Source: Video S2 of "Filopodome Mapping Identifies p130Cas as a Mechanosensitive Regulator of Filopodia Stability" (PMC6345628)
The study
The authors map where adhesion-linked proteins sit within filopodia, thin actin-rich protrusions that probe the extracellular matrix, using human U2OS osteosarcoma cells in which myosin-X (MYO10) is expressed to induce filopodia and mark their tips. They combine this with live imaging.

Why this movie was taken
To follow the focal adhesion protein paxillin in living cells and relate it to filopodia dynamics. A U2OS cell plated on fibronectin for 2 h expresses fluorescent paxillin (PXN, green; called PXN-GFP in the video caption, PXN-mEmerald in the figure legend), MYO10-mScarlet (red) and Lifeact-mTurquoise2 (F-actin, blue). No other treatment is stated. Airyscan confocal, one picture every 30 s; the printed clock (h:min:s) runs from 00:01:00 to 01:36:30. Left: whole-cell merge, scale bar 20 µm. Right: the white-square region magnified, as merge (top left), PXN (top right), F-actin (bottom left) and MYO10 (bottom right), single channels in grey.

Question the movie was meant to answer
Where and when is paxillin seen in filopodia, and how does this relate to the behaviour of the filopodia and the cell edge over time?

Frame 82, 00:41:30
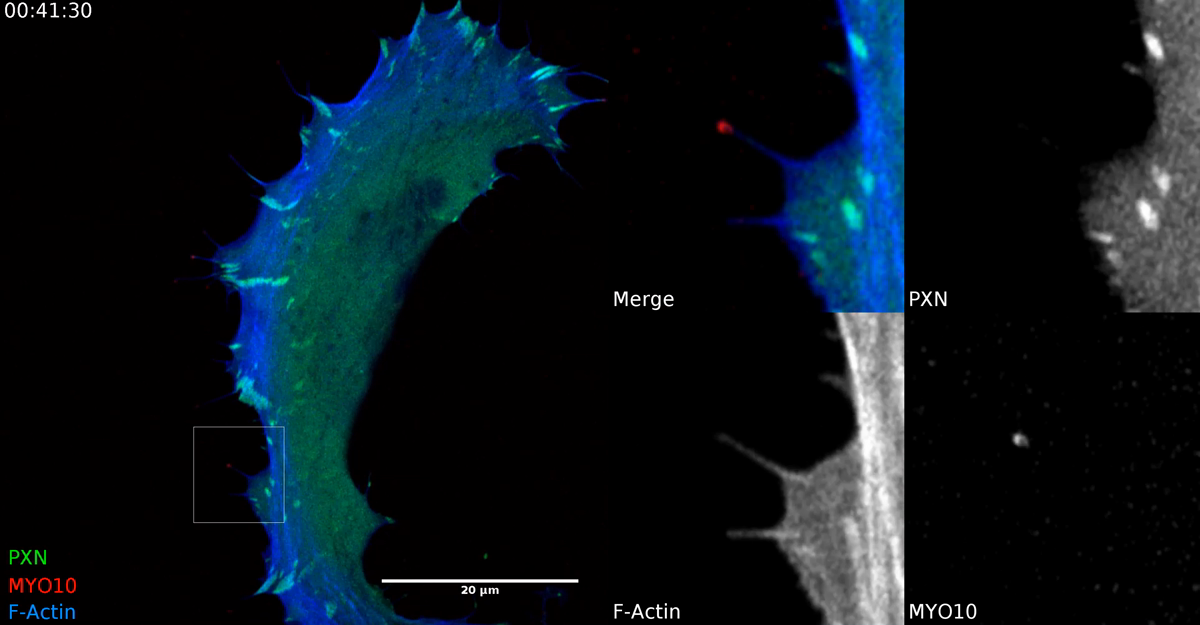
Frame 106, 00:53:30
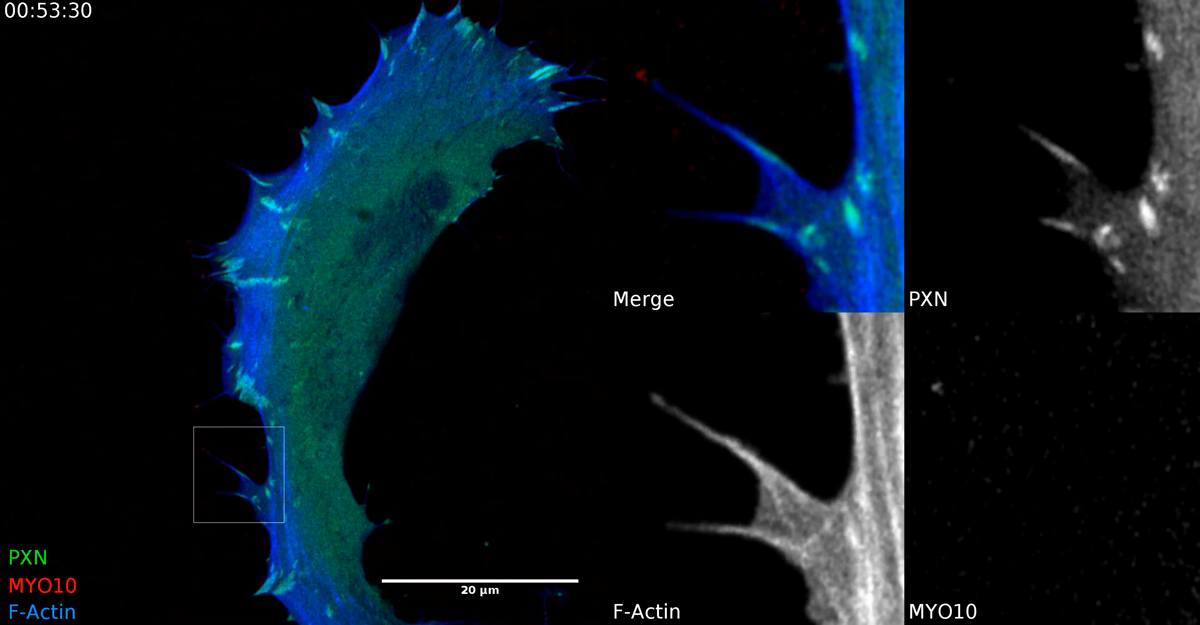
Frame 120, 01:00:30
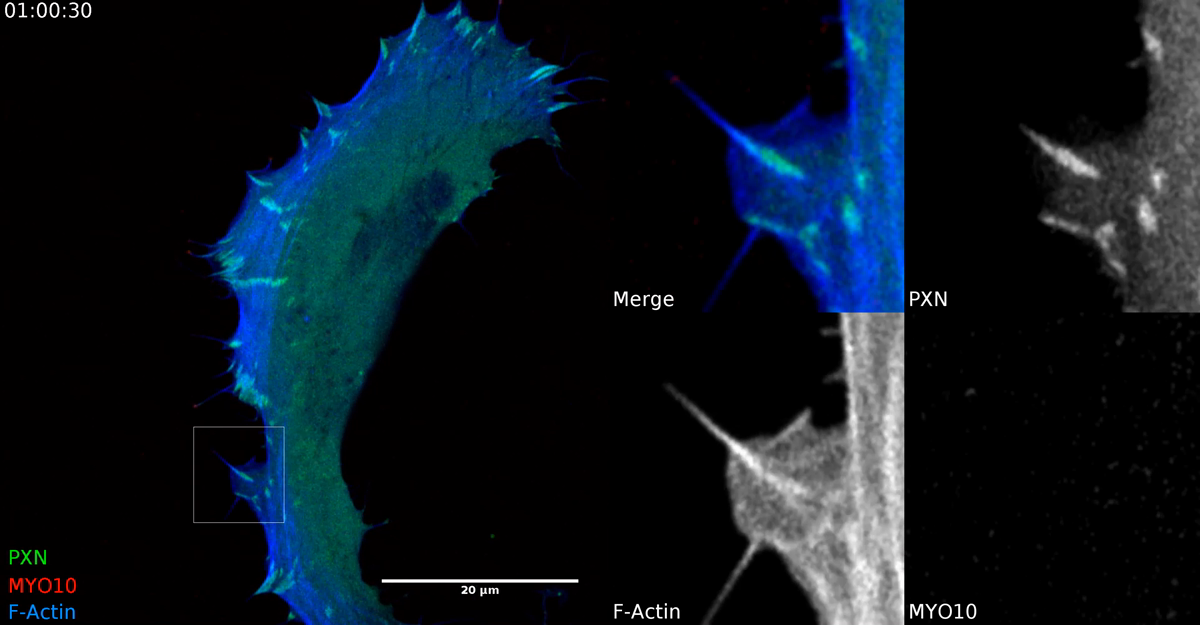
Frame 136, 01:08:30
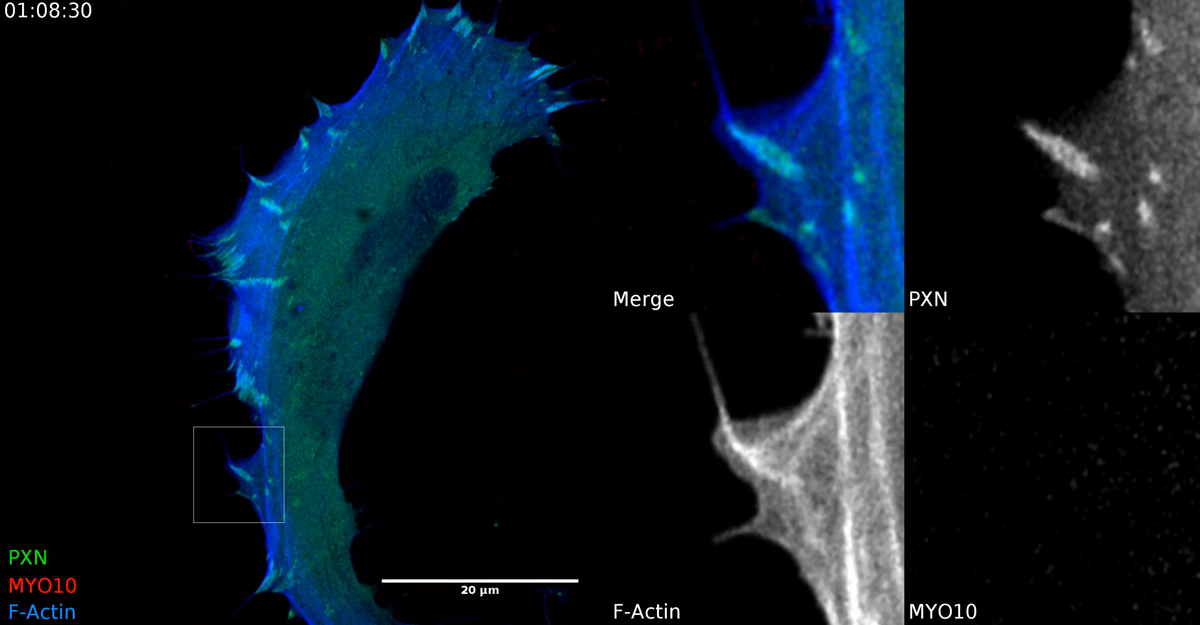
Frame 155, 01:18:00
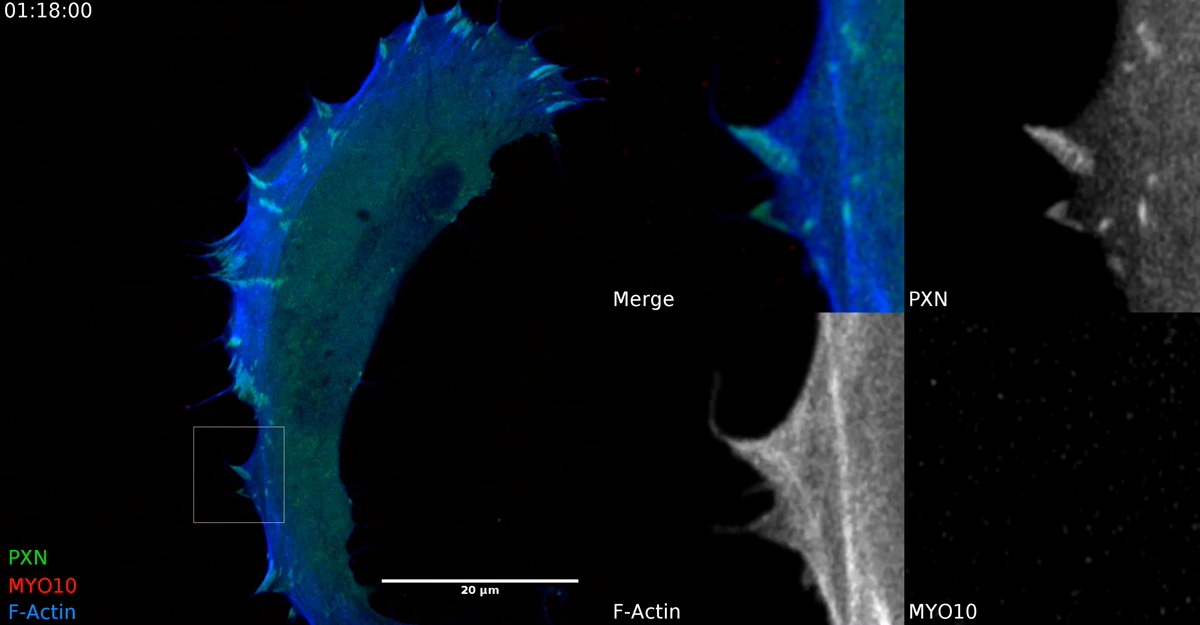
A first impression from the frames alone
Repeated one-way sweep: the upper filopodium grows outward, swings toward the bay above, folds back, disappears and regrows. Seen: the filopodium repeatedly leaves the outer end of the paxillin streak pointing outward, swings toward the upper bay, lies over it or curls, and is lost (about 00:59:00, 01:06:30, 01:10:00 and 01:18:30) before an outward one returns. I do not find a comparable swing to the opposite side from this root. The notes record each swing, but not that they share one direction or form a cycle. Inference: the root may be a hinge with a directional bias, set by twist of the actin core, lateral cortical flow, or membrane tension pulling the shaft toward the bay. The filopodium beside the lower adhesion turns the other way, from oblique at 01:00:30 to nearly straight away from the upper one at 01:01:00. That argues against one fixed handedness and favours local geometry. With only about four irregular cycles, chance remains possible.

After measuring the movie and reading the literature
Filopodium regrows and bends at its old tip
In one cell, a thin protrusion regrew past the point where its tip had been held and bent over near that point five times towards the same side, but it had leaned the other way just before, so a preferred direction is not shown.

What could not be tested comes first: tip identity between 30 s frames, depth, adhesion strength at the hinge, and any inhibitor. Cause is therefore inferred throughout, from one root in one cell.

Early in the movie the upper filopodium's tip stays at one place: a MYO10 spot is there in 27 of 27 frames 66-92. Paxillin then builds along the shaft behind it. From frame 93 new actin extends beyond this site and later bends near it. In 22 bend frames the straight part ends within about 0.2 um of the old tip in 11, within 0.53 um in 21, and 1.0 um beyond it in one. So there is a hinge region, not an exact pivot.

In frames 104-155 the free end makes five excursions, all towards the upper bay; all six single-frame turns of 30 deg or more go that way, although smaller ones go both ways (13 v 5 at 10 deg or more). Just before this window, at 100-103, the free end lies about 75 deg to the opposite side. The count is then five against one, which chance could give. After 156 the filopodium regrows but no sweep is seen in the last 18 min. The lower root bends up twice and down once.

One of four other movies opened shows a similar hinge: in mmc5, one talin streak end bends three times to one side and its neighbour goes both ways. The remaining three were only sampled. A search for handed drift along cell edges found balance in seven panels, but controls show it misses sweeps as fast as these.

I favour repeated extension from an old tip site with an unattached end that buckles or drifts, its side set locally. One result counts against a MYO10-driven version: MYO10 is above background at the hinge in only 8 of 53 frames 104-156, and at none of six hand-placed tips in 134-146, though bleaching or focus may contribute.

The source pictures one folded posture (Fig. 5A, 77 min) without comment; Fig. S2 adds fixed cells only. PMC4167701 already reports bending and lateral movement of non-adherent distal segments, and PMC5651867 reports re-extension from tip adhesions with turns both ways. What remains is several successive rounds at one former tip: a modest new example, with no demonstrated directional bias.

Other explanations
1. Chirality from twist of the actin core, about 10%. For: clockwise-on-screen outnumbers the other sense among the few hinge excursions read; mostly one-handed axial rotation is published. Against: lower root counterclockwise at 116-119; upper root on the other side at 100-103; talin left end both ways; slow tangential motion balanced, clockwise fraction 0.49-0.53 in seven panels of five movies, with two lower limits at 0.50. That test recovers up to about 10 deg/frame and is blind at 25 or more.

2. Flow or membrane tension towards the concave bay, about 15%. For: five of five bayward in the window; a sheet fills the bay from about frame 114. Against: the first excursion precedes the sheet; the bay persists after 156 with no sweep. Neither flow nor tension was measured.

3. Different filopodia, or out-of-focus passage, about 5% as the whole account but likely for some jumps. For: 50-70 deg steps, two branches at 103, 109 and 136. Against: gradual runs at 112-115.

4. Drift, duplicated frames or display artefact: unlikely.

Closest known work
PMC4167701 (opened by passages), nearest: filopodia with a non-adherent distal section show 'bending, fracturing, recycling or lateral movement' while the proximal adhesion grows unchanged. Same: fixed adhesion, mobile distal part. Left as new: five successive rounds near one former tip, counted, with angles.

PMC5651867 (opened by passages): second extension from a tip adhesion with sharp turns both left and right (n = 85), myosin-X cells. Same: regrowth at an angle from a tip adhesion. Differs: first and second extensions, not a series. Its left and right turns speak against a fixed direction.

PMC8960877 (opened by passages): sweeping, buckling, axial rotation (51% counterclockwise, 9% clockwise, 40% undetermined). Differs: 3D rotation about the shaft.

PMC2910478 (opened by passages): filopodia moving laterally along the lamellipodium.

PMC5736583 and PMC7296148: abstract openings only.

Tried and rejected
Needed tests that could not be run: tip identity at 1-2 s, depth, myosin II or formin inhibition, integrin at the hinge; none is in the movie. 

Margin kymograph: clockwise fraction 0.60 (95% CI 0.48-0.72) overall, 0.65 (0.52-0.78) without the inset zone, 0.37 (0.11-0.62) inside it: inconsistent. Tile flow: balanced, but blind to fast sweeps and erratic on the real inset. Lower-root ring: contaminated by cell body; only clear runs used. Actin-end measure: failed in dim frames and threshold dependent, hence the MYO10 test. Free-tip MYO10: hand-placed positions, weak evidence.

